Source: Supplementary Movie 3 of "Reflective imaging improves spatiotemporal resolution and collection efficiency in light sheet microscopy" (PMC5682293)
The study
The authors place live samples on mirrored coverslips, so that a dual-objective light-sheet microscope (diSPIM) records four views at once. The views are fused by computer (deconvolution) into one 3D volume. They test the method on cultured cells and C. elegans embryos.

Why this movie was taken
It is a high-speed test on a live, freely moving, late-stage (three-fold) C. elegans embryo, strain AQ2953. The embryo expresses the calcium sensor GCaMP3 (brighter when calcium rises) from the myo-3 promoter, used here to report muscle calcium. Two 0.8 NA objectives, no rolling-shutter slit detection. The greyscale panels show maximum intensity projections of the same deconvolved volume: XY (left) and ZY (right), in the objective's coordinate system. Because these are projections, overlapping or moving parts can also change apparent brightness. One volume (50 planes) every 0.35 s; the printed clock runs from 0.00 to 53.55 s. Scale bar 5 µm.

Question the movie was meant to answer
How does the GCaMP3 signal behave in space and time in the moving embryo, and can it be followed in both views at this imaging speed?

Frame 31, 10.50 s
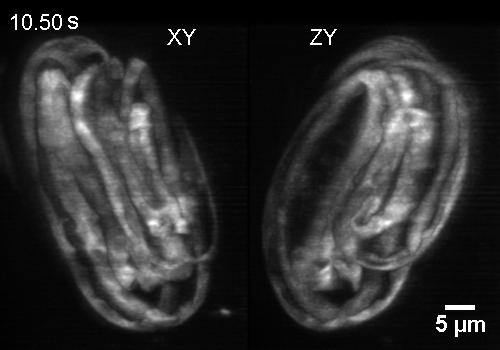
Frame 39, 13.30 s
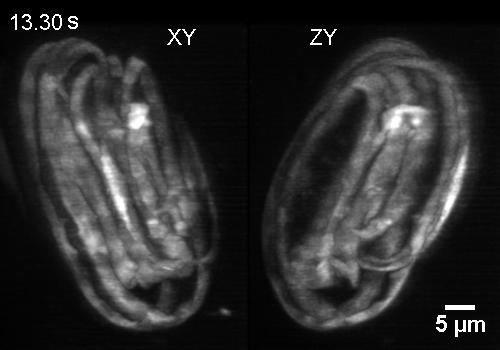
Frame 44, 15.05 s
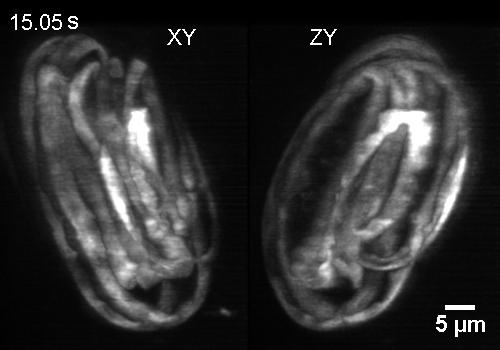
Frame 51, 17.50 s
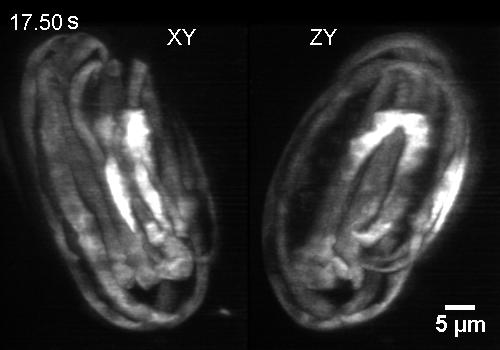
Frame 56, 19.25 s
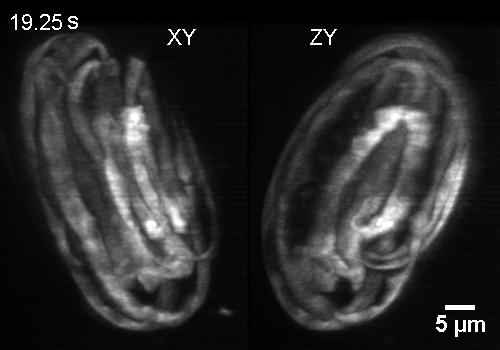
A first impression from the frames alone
One probable muscle cell fires as a repeating train that becomes more closely spaced and then stops. The frames and notes show the segment lighting by 11.20 s, peaking near 11.90 s, brightening again at 13.30 s, and peaking near 15.05, 16.10 and 17.15 s before fading from 18.20 s, with the same ends and the same order in both views. Successive rises come about 1.5-1.7 s apart at first and about 1 s apart later, with shallower dips. Body-wall muscle is known to fire calcium-based action potentials. That this is a single-cell pacemaker-like train in an unhatched embryo is inference; rhythmic motor input to that cell would look the same. Most nearby muscle does not share the train, so drive to the whole body is unlikely. Saturation and GCaMP3's slow decay may hide further spikes.

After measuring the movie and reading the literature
Embryonic muscle strip flashes five times, then fades
In one unhatched worm, a spindle-shaped muscle strip brightens in five quick calcium steps and then fades, but the steps do not clearly speed up, what sets their timing is untested, and the paper already plots a similar train in another strip of the same embryo.

What cannot be tested comes first. The movie has no calcium-insensitive channel, no raw volumes and no mutant, and half of the strip is clipped in the later part. So the cause of the rhythm is open.

What is seen is solid for one strip in one embryo. A spindle-shaped muscle strip against the eggshell brightens in abrupt steps at 11.20, 11.90, 13.30, 14.70 and 15.75 s. These five onsets appear in 24 of 24 analyses across both views, three measures and four sensor decay times. Two deep troughs between steps are unsaturated. The strip's jaggedness in time exceeds all 2,330 displaced control regions, the largest of which lies on the neighbouring strip. The shell edge stays put and the patch hardly moves. Movement as the main cause is therefore unlikely, but small shifts accompany the second step and the late widening.

Two parts of the reader's account do not stand. The train does not clearly close up: the shortest gap, 0.7 s, comes first. Nor is the 17.15 s peak a clear extra flash of the same cell: it depends on the decay assumed and coincides with the tip darkening and an inner band brightening. A second cell joining and the same cell shifting are both possible.

Who sets the timing? The neighbouring band is nearly silent during the first two steps and rises later. I first read this as shared timing. Tested against 710 control blocks, the synchrony passes in one view (0.74) and fails in the other (0.52, 95th percentile 0.60). It therefore neither excludes a pacemaker nor shows common drive. Late embryos with little synaptic release still move subtly, so both remain possible.

The phenomenon is in the paper in part. Supplementary Fig. 3b plots a multi-peak train in a strip on the opposite edge of the same embryo, in four raw views; my trace gives five onsets at the same times. The authors used it to confirm real transients and do not discuss rhythm in the passages I read. Fig. 2b shows the flagged strip bright but unplotted, and Supplementary Fig. 2 has no time course. In Movie 4 one strip flashes twice, 5.4 s apart, not five times. A blind search for trains was triggered by sliding muscle and gives no usable count.

Bursts of muscle action potentials are known from electrical recordings. This is a real but ordinary case: one more strip with a burst, next to one already plotted. Both hand-checked trains begin with a 0.7 s pair, but two chosen trains in one embryo cannot establish a pattern. The strain's red protein would allow the decisive ratio measurement.

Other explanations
1. Intrinsic pacemaker in one cell, ~25%: the neighbour is nearly silent during the first two steps (ZY inner band 69 at 11.90 s against 63-66 before), which allows it; one short train gives no evidence of ongoing pacemaking. 2. Motor input, ~45%: fits late embryos, whose mature movement needs synaptic release, while unc-13 embryos still make subtle local movements; untested. 3. Coupling or recruitment, ~20%: the neighbour rises at 13.3, 15.05, 16.1 and 17.5 s. Zero-lag correlation with the strip is 0.74 in XY but only 0.52 in ZY, below the 0.60 95th percentile of 710 control blocks scored more generously (maximum 0.83); the next strip gives 0.40. So synchrony passes in 1 of 2 views and is not established. 4. Movement or projection as main cause, ~10%: shell edge 456.4-458.1 px and summed brightness doubling speak against; tip loss and band widening after 16.5 s may be movement. 5. Lamp flicker, repeated frames, rescaling: excluded. 6. Smooth plateau: excluded by unsaturated troughs at 12.95 and 14.35 s.

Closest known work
Nearest: PMC5682293 (opened, source), Supplementary Fig. 3b: same embryo, same kind of multi-peak train, raw views; differs in strip and time, no interval analysis. What is left as new is only a second, unplotted strip with a similar train. PMC8937234 (opened, passages): spontaneous bursts of ~10 action potentials in body muscle at 0.1 Hz, often ending in plateau potentials; same general form, but patch clamp, not embryo calcium. PMC11781704 (opened, passages): burst and regular muscle firing; electrophysiology and model. PMC9448323 (opened, passages): embryo movement and unc-13; no muscle calcium trace in the passages read. PMC12799128 (opened, passages): motor neurons and embryo muscle by behaviour; no muscle calcium trace in the passages read. The 2013-2014 dual-view embryo papers were not opened (only cited in a search result), so prior muscle traces there are unchecked.

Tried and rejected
Train that closes up: not shown, first gap shortest. A clean separate 17.15 s spike in the same cell: unresolved, clipping and tip loss. Neighbour recruited in step: 1 of 2 views passes controls, so withdrawn as evidence against a pacemaker. Blind census of trains: not specific, triggered by movement. Third train at the bottom edge: strips slide through the region. The bright arch does not share the strip's dips: its thresholded area grows almost smoothly, 343 to 1,565 px, though clipped. Lamp, repeated frames and drift: rejected.

